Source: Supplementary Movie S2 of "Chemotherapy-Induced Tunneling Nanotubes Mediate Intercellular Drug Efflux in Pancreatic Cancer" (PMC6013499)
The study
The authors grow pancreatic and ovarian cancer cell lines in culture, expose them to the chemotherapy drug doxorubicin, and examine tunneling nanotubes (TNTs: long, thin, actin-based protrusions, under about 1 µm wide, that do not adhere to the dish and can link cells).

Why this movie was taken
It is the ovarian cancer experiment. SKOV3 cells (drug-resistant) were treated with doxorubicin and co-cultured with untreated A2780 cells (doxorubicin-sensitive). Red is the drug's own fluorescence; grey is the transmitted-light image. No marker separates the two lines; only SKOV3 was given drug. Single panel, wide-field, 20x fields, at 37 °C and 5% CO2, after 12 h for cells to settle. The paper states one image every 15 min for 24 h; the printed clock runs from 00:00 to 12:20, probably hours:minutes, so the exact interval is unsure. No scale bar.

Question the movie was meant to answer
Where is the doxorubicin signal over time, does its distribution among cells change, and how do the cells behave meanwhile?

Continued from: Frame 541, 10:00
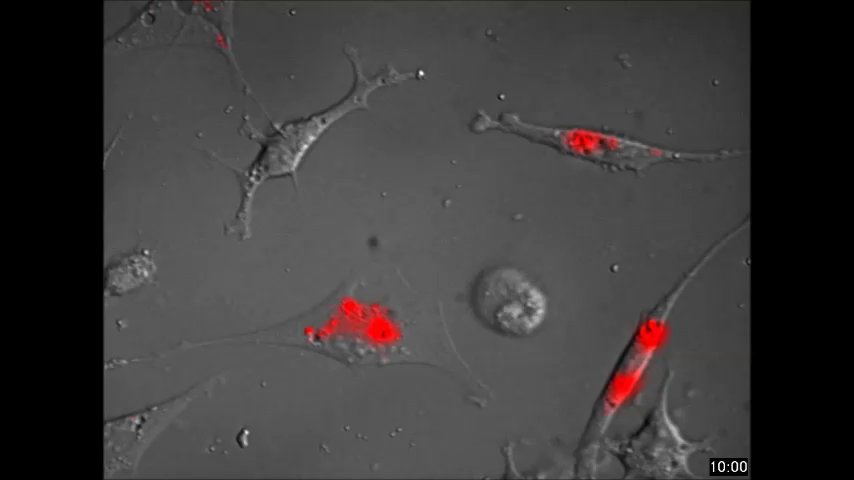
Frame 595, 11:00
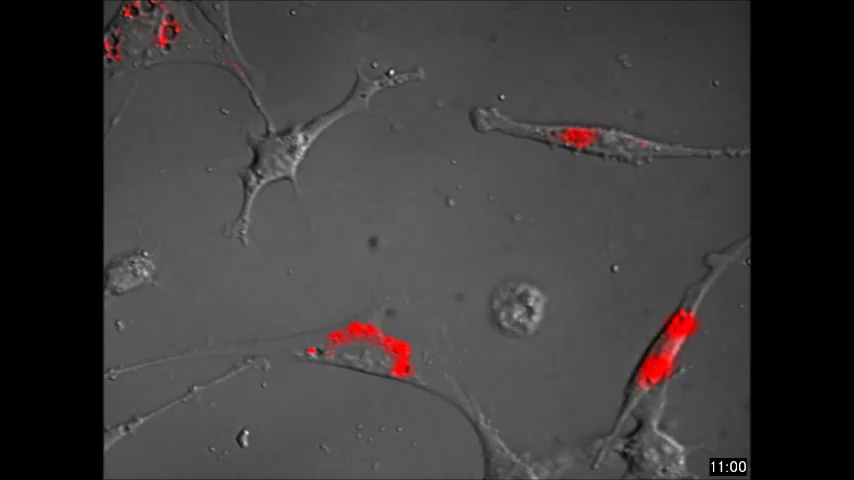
The dead central cell has lost its swollen balloon and left a smaller, granular remnant. The collapse occurs within 20 minutes and the remnant barely changes afterward, supporting membrane failure. It still shows no drug, so the cause of death remains unknown.

Among the living cells, loaded and unlabelled neighbours form closer contacts without detectable transfer. The far-border cell moves back into view with drug outlining dark vacuoles. Its fine strand becomes a thicker, tapered arm that joins the upper unlabelled cell by 10:40; I called it nanotube-like, but it now looks more like an ordinary cell process. Faint puncta sit at its base at 11:00, with none in the recipient.

The brightest cell spreads its drug into an arch around the nucleus while its drug-free leading edge extends to, or overlaps, a cell entering below. The loaded spindle reverses toward its long strand, both pools moving with it and its former leading process thinning. The star-shaped cell's arm now meets its flank, but stays dark.

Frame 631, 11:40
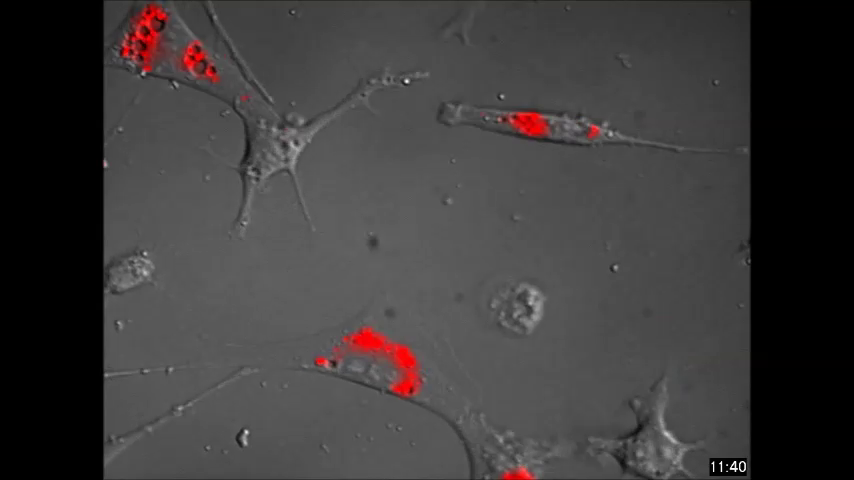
The loaded cells are still carrying their drug with them. The spindle beside the star-shaped cell slides along its strand, its two pools merging, then leaves view by 11:40. The star-shaped cell loses that contact and keeps a free arm without visible drug, so the loss of signal there is most likely departure, not unloading. Signal meanwhile appears in the cell the brightest cell overlaps as more of its body enters, so that partner was already loaded and this is arrival, not transfer.

The far-border cell advances and broadens its contact with the upper unlabelled cell, carrying drug around its vacuoles. One punctum sits near the junction, and at 11:40 a fainter one appears over the upper cell's own body, where none was detectable at 11:20. This is a second candidate for transfer, but it is a single time point and may lie in a thin loaded lamella above that cell. The upper cell extends a new thin process elsewhere. A straight strand now separates from this contact, so part of the arm I gave the far-border cell may belong to another cell.

The central cell's former partner moves forward, thinning its tail, while a small second drug cluster strengthens behind its nucleus, probably by vesicle gathering.

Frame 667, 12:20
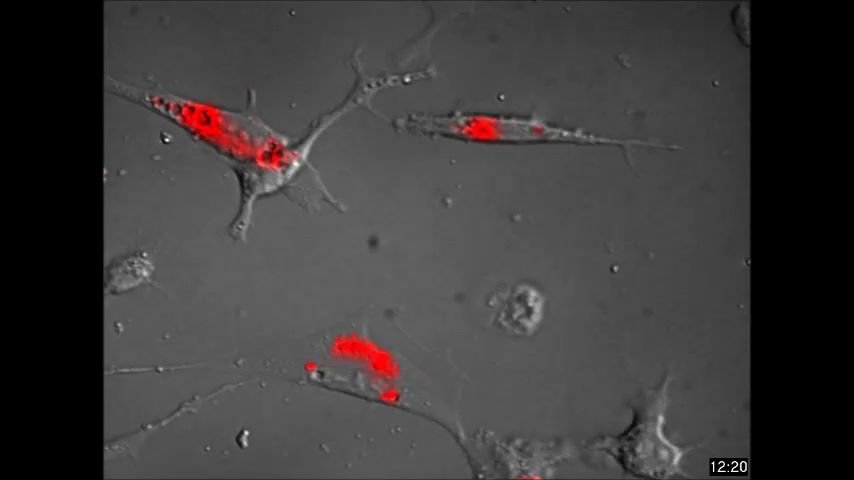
The far-border loaded cell is migrating onto the upper unlabelled cell, carrying its drug with it. By 12:00 its rear has narrowed and its front pool of drug-ringed vacuoles has reached the contact, while the faint spot over the upper cell's body has almost gone, so it was brief. By 12:20 the pools are linked by a band, and the front one lies over the unlabelled cell's body and the base of its long arm. The signal arrives with the loaded cell body, so overlap explains it better than transfer, although vesicle exchange across so close a contact could be hidden. The recipient thickens beneath it, probably under compression, and remodels a lower process into a ragged lamella. Its long arm shows no clear drug.

The central cell's former partner advances toward that arm and shortens its tail. Its second drug cluster has faded, so the gathering I suggested was not sustained.

The brightest cell's arch separates into a main mass and a smaller cluster beside the nucleus, so sorting continues. The central cell's remnant is unchanged and drug-free, and the brightest cell's former unlabelled neighbour is just as still, so both are most likely dead. Transfer, through a nanotube or otherwise, remains possible but unproven.

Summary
The loaded cells, probably SKOV3, hold doxorubicin in granular stores beside largely signal-free nuclei, which suggests lysosomal trapping, as in other resistant cells (PMC5043608), though quenched nuclear drug could be missed. At 00:00 the drug is unevenly held. By 03:00 the brightest cell has a crescent flanking its nucleus, and the once-rounded cell has spread and split its store between the nuclear ends. These cells then migrate, separate and reverse direction, carrying most of their drug as intact packages. By 09:20 the brightest cell's store lies mainly toward its front; by 12:20 it has divided again.

Unlabelled cells repeatedly make and lose contacts with loaded ones. The central one gains a drug spot at 05:40 while joined to a loaded neighbour, loses that junction by 07:20 and keeps a fading trace until 08:40. It blebs by 09:40, balloons by 10:00 and leaves a still, granular remnant. The brightest cell's former unlabelled neighbour withdraws its processes from 07:20, collapses by 08:40 and then stays still, so it probably died too. At the end, a loaded cell that entered from the field edge migrates onto the upper unlabelled cell.

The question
The movie answers this partly. It shows clearly that detectable doxorubicin stays mostly in perinuclear stores within loaded cells (03:00, 07:40, 09:20, 12:20). Its distribution across the field changes mainly because those cells migrate, enter and leave, while other cells contact, retract or die.

It supports but does not prove transfer between cells. The best candidate is the central cell's spot, about three hours long: it appears during contact, moves with the cell, outlasts the junction and precedes death. But no crossing is seen at 20-minute spacing, the loaded neighbour's signal also expands at 05:40, so weak drug already present may have become visible, and the arm can't be confirmed as a nanotube. A briefer spot over the upper cell at 11:40 may belong to the loaded cell lying on it, and overlap at 12:20 could hide exchange. At 06:40 a short link between two loaded cells carries signal. The display threshold, single view and unmarked cell lines limit all of this.

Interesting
First, drug stores repeatedly split to opposite ends of the nucleus, and the brightest cell's shifted frontward during migration (03:00, 07:40, 09:20). Vesicle positioning may follow cell polarity. I am confident of the pattern, less of the mechanism. Co-image LAMP1, microtubules and the centrosome, then depolymerise microtubules.

Second, some loaded cells contain dark vacuoles rimmed by drug (07:40, 12:20). These could be swollen endolysosomes or macropinosomes with drug in or around their membranes, perhaps reflecting drug-induced lysosomal stress. I am moderately sure of the vacuoles, unsure of their identity. Test with LAMP1, dextran and pH probes, comparing undosed cells.

Third, the cells that die in view are both unlabelled, one clearly and one probably, while no loaded cell is seen to die. One had a drug spot for three hours and the other only a brief, fainter one (06:00–06:20), so a lasting visible dose does not by itself explain death. Sensitivity to a sub-threshold dose, from contact or from the medium, or unrelated stress could explain both. Label each line, add caspase and membrane-integrity reporters, quantify raw doxorubicin, and compare with co-cultures never given drug and with cells fed only conditioned medium.

